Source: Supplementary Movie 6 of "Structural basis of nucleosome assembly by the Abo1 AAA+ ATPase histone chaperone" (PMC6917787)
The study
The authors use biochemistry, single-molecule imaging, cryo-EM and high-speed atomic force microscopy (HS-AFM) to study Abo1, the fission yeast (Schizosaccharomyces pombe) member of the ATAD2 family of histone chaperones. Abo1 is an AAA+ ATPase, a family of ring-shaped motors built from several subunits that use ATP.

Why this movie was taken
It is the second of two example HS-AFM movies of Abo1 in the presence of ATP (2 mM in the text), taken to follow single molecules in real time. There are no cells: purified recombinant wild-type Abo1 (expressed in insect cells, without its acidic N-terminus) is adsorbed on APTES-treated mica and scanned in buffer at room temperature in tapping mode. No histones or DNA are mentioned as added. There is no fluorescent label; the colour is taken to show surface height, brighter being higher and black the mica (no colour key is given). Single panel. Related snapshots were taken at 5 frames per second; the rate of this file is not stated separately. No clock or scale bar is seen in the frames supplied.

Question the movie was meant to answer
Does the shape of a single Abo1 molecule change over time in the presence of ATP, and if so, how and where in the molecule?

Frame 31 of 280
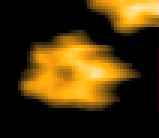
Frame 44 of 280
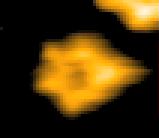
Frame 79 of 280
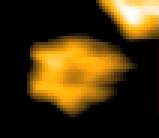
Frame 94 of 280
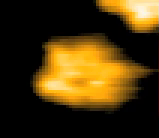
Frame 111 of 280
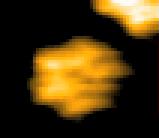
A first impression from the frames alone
The same lobe vanishes and returns three times, with very unequal times missing. Seen: this lobe is missing at about frames 25-33, 56-70 and 82-103 and returns each time, while most of the ring stays in place. A lobe at the same position shortens again at 264 and does not return before the end. Established: AAA+ rings often have a seam where one subunit sits at a different height, and random ring opening is reported for Abo1. Inference: reversible drop or tilt of one subunit. The repeated choice of one position is not expected if six equivalent subunits fire at random; one subunit may be predisposed by its mica contact, its nucleotide state, or memory of a previous opening.

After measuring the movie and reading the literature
Ring lobe that vanishes repeatedly is already plotted
In one Abo1 molecule, one of six lobes vanishes and returns three times in about 20 seconds, but the authors already plotted all three events for this molecule and told a reviewer that some subunits open more than others.

No movie with apo protein, ADP, a slow analogue or varied tip force is supplied, so the cause of lobe loss and its link to hydrolysis cannot be tested here. What follows concerns one molecule in this movie, with one molecule in each of two others.

Abo1 forms a six-lobed AAA+ ring. The bottom lobe of this ring vanishes and returns in 3 of 3 claimed episodes. Its extent falls from about 40-43 to 35-36 pixels at frames 24-33, 56-70 and 79-104, with a drop in displayed height; raw frames agree. The late shortening from frame 264 is real, but follows a visible disturbance of the ring.

The likeliest explanation is the authors' own: a subunit drops or tilts at the seam of the ring. Wild-type Movie 5 shows reversible losses at other lobes; the Walker B ring loses one lobe and does not regain it. Against this, the Walker B loss coincides with a scan disturbance in frame 36, so it may be tip-triggered; the published panel shows frames either side of it. Rocking on the mica is not excluded.

The finding is already published. Supplementary Fig. 17a analyses this molecule, and its subunit 4 row has the same three boxes and the late one. A reviewer asked whether one subunit is favoured; the authors agreed that some are, and suggested surface attachment as a partial cause. The reader's inference that repeats of one position argue against random firing is not supported: opening counts do not differ from even in 3 of 3 rasters, with low power. Time open is unequal.

One feature is plotted but, in the passages I read, not discussed. While the bottom lobe is present between losses, its lower-right neighbour is missing (extent r = -0.53; height only -0.16). One of the two is open for 99% of 4.8-26 s. Movie 5 has one similar exchange. As a general rule the evidence is mixed: adjacent handoffs exceed jitter in 2 of 3 rasters at one tolerance and 1 of 3 at another, adjacency is unremarkable under label permutation in 3 of 3, and pixel-based calls agree only partly. The pair was chosen after looking. I give a real exchange rule about 15%.

The nearest other work, HS-AFM of human ATAD2 and of ClpB, reports blade loss and seam breaks; I saw no back-and-forth exchange in the passages read.

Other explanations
1. Scan or tip artefact, about 10% as full cause. For: streaks on the right edge; Movie 7's loss begins at a scan glitch. Against: states last 10-26 frames; lost positions differ (bottom and lower right here, lower left in Movie 5, left in Movie 7). Tip-force dependence untested.

2. Whole-ring tilt or rocking on mica, about 15%. For: lobes 3 and 4 in anti-phase; ring reorients at about 214-228; the authors' reply mentions side-on views. Against: left lobes keep their angles over frames 20-110. Not excluded as a contributor.

3. Exchange of the gap between neighbours, a refinement of the best explanation: fits frames 24-104 better than one lobe acting alone, but equally one lobe could swing between two slots beside a hidden sixth. Images cannot separate these.

4. Memory of a previous opening: three events in one molecule cannot test it.

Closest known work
Nearest: PMC6917787 (source, opened): same molecule and events, unequal use conceded. Nothing in the reader's claim is left as new; only the 3/4 alternation goes undiscussed, and it is visible in their raster.

PMC10539301 (human ATAD2, opened): disappearing blades by HS-AFM in ATAD2 Walker B; recounts repeated breaking and recovery in Abo1. No lobe-choice analysis in passages read.

PMC5984625 (ClpB HS-AFM, opened): seam breaks and up-and-down protomers; no clear rotary shift of the seam, often two opposite seams. Different protein.

PMC7289582 (commentary, opened): repeats random opening.

PMC13483934 (preprint on AAA+ asymmetry; abstract opening only): background.

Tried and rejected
Uneven choice of lobe by opening counts: not detected in 3 of 3 rasters, low power. Neighbour rule by label permutation: not detected in 3 of 3 rasters; pixel version significant in 1 of 4 windows (Movie 5 frames 1-260, p = 0.014), with overcalled losses. Scan direction as sole cause: rejected because positions differ between movies. A check failed on a library argument; redone in a check. Movie 7 radial extent was spoiled by a touching neighbour; only its height map and raw frames were used. Rasters were read by eye to about 0.2-0.4 s.

